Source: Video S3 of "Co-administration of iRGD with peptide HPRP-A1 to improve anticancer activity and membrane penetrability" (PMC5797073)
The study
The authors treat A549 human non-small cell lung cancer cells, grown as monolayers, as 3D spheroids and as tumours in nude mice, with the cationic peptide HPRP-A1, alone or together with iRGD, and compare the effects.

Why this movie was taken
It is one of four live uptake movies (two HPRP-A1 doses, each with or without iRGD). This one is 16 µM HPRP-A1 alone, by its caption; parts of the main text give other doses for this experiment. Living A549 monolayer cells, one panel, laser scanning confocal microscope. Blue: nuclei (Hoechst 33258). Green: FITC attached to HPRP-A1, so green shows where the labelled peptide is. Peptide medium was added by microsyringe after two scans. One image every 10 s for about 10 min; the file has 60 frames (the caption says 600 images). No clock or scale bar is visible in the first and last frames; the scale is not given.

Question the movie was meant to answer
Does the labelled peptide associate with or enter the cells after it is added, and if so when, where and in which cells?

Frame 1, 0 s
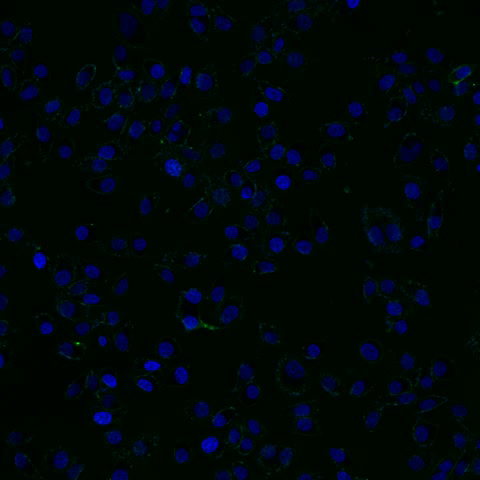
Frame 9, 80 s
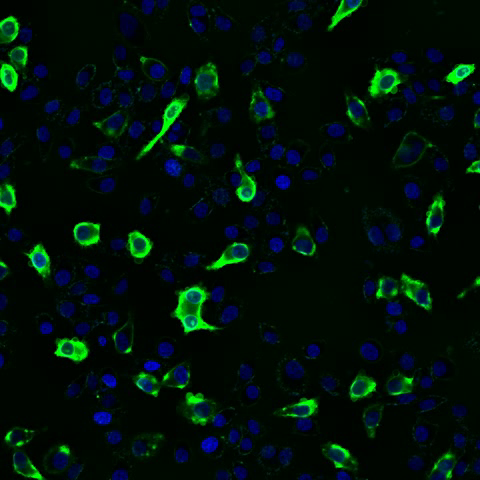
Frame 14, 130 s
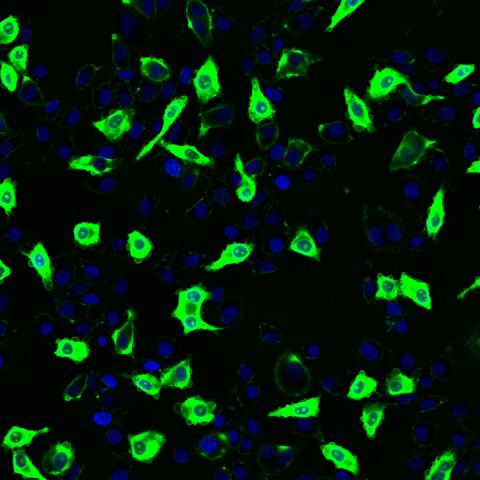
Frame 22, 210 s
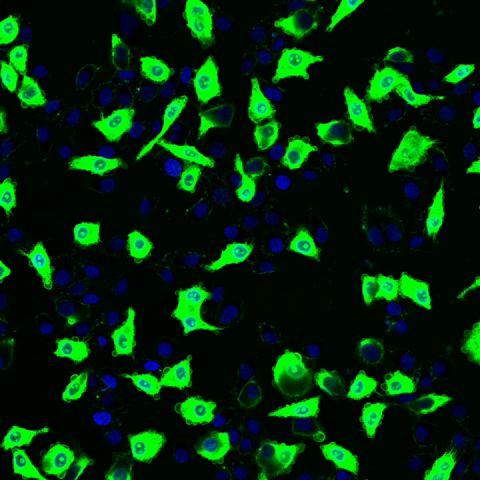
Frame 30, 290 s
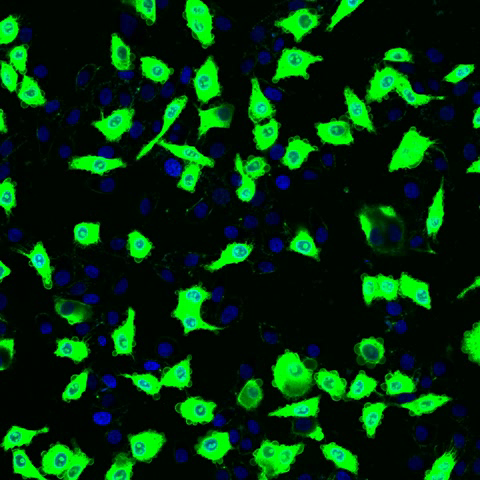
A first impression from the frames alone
Entry starts at one corner or process tip, and in one cell the same site later blebs. Seen: before filling, several cells carry one compact bright patch at a corner, pole or process tip (30-60 s in the early cells, 100 s in the large round cell). Filling then proceeds from that side, and in the large round cell the first bleb-bearing cap forms where the spot appeared. The notes describe local entry but not a shared preference for tips. Inference: tips may have higher curvature, more exposed anionic lipid or glycan, weaker cortex support, or more membrane per volume, so threshold peptide density is reached there first. A thin tip may also simply fill visibly first.

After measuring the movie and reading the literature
Peptide spreads from one spot; tips barely favoured
In most of the lung cancer cells that filled with this labelled peptide, the green signal began at one small patch of the cell edge and reached the far side later, but the patch lay at a corner only slightly more often than chance and did not reliably mark where the cell later bulged.

The reader's proposed rule, that entry prefers tips and the entry site later blebs, did not hold up. What does hold is a focal start in most cells that filled.

In this movie one edge patch outpaced the rest of the margin at least threefold within two frames of onset in 48 of 55 measurable cells. Simulated cells whose margin brightens evenly, with matched gain and noise, did so in 2 of 54. S4 gives 53 of 74 against 4 of 65. S1 (5/5) and S2 (8/9) look alike but are too few to beat their simulations. The small hot area at onset, median 9% of the margin, is not enough by itself: even filling also looked small in 21 of 55.

From the patch the signal moves outward. With everything near the patch left out, distance still ordered arrival (rho above 0.3) in 31 of 55 cells, against 3 of 55 simulated; 14 of 55 showed no positive order. The far margin lagged by a median 40 s.

Tips are only faintly favoured. Distance from the cell centre and curvature at 7-10 px are at chance, while control sites near true tips score 0.84. Corner closeness shows a small excess, 40 of 92 isolated cells against 33%; other thresholds give p of 0.02 and 0.10. Curvature at 4 px points the other way. Thin corners becoming visible first would give the same excess. Patches were not at brighter membrane beforehand in this movie, but no membrane dye was used.

In the large round cell the patch, clear at 90 s, is where bulges appear from about 140-170 s. Another cell agrees; an S1 cell does not. Only 3 of 32 first protrusions lay near the patch, by a method biased against finding them there.

Cause is untested. Local membrane failure or a nucleation zone is my inference, needing a membrane dye, PI, calcium and annexin V. The paper's Figure 5 and supplement plot or caption whole-field uptake; Figure 6C shows peptide-rimmed blebs but not entry sites. Entry from specific cell areas is already described for other cationic peptides (PMC8639150; PMC6964662) and single-point entry in yeast (PMC5333355). New here are only the counts for this peptide in A549 cells and the mostly negative tip test.

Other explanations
1. Tips favour entry through curvature, lipid or cortex (the reader's reading). For: 40/92 near a corner vs 33%, p=0.004; small long-axis excess. Against: radial and 7-10 px curvature at chance with a working positive control; 4 px curvature opposite. Dominant rule about 7%; weak real bias about 35%; cause untested.
2. Thin processes fill visibly first (geometry): predicts the same small excess. Not separable. About 35% as its source.
3. Even brightening plus noise, with a first-crossing detector picking a spot. Explains small onset area in 21/55 but not contrast (2/54 vs 48/55) or held-out ordering. About 5% in S3/S4; not excluded in S1/S2 by numbers.
4. Brighter membrane at tips beforehand: spots sit at average pre-loading brightness in S3 (0.50, n=41). About 5%; frame 1 rim is not a true membrane dye.
5. Codec/segmentation artefact: affects fine edges, so can affect the 4 px result; under 5% for focality.
6. The spot site predicts the bleb: named cell and another yes; 3/32 by measurement, and a counter-example. About 12% as a rule.

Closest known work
Nearest, PMC8639150 (opened at matching passages): states that direct translocation of cell-penetrating peptides often seemed to originate from specific areas of the cell, citing Duchardt 2007, Ziegler 2005, Hirose 2012, Wallbrecher 2017, Allolio 2018. Same: local start. Differs: other peptides. Left as new: the count for HPRP-A1 in A549 and the mostly negative tip test.
PMC6964662 review (opened at matching passages): nucleation zones at high concentration; R12 particles of 1-3 um with surface phosphatidylserine. Primary papers not opened.
PMC5333355 (opened at matching passages): PuroA enters Candida through a single point; discusses a single break site for histatin-5. Same kind, in yeast.
PMC4583266 (opened at matching passages): FITC-HPRP-A1 on HeLa every 30 s to 180 s; uptake rate only in passages read.
PMC11371239 (opened at matching passages): damage limits peptide delivery; no entry-site passage returned.
PMC12735085 (listing only): Pep-1 attacks bilayer patch edges.

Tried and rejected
Onset area alone as proof of focality: rejected, since even-filling simulation gives <=20% margin in 21/55. Rho 0.52 against random sites: replaced by held-out rho 0.31. Ring-stage outlines: 23 of 63 S3 cells lost and distorted by spot bloom; gave curvature 0.39, p=0.01, against tips, not relied on. First final-mask outlines: radial 0.53, curvature 0.51, tip distance percentile 0.42, p=0.02, a small excess toward tips. Pre-brightness with ring outlines: spots at dimmer sites (0.35, p=0.008). Pre-loading brightest margin in S4 lies away from corners (0.39, p=0.01). Nearest-neighbour nucleus: no relation (0.53-0.54, p=0.22, 0.11). A check returned nothing. Visual check shows mis-picks and duplicates, diluting the tip tests. Many p-values, uncorrected.

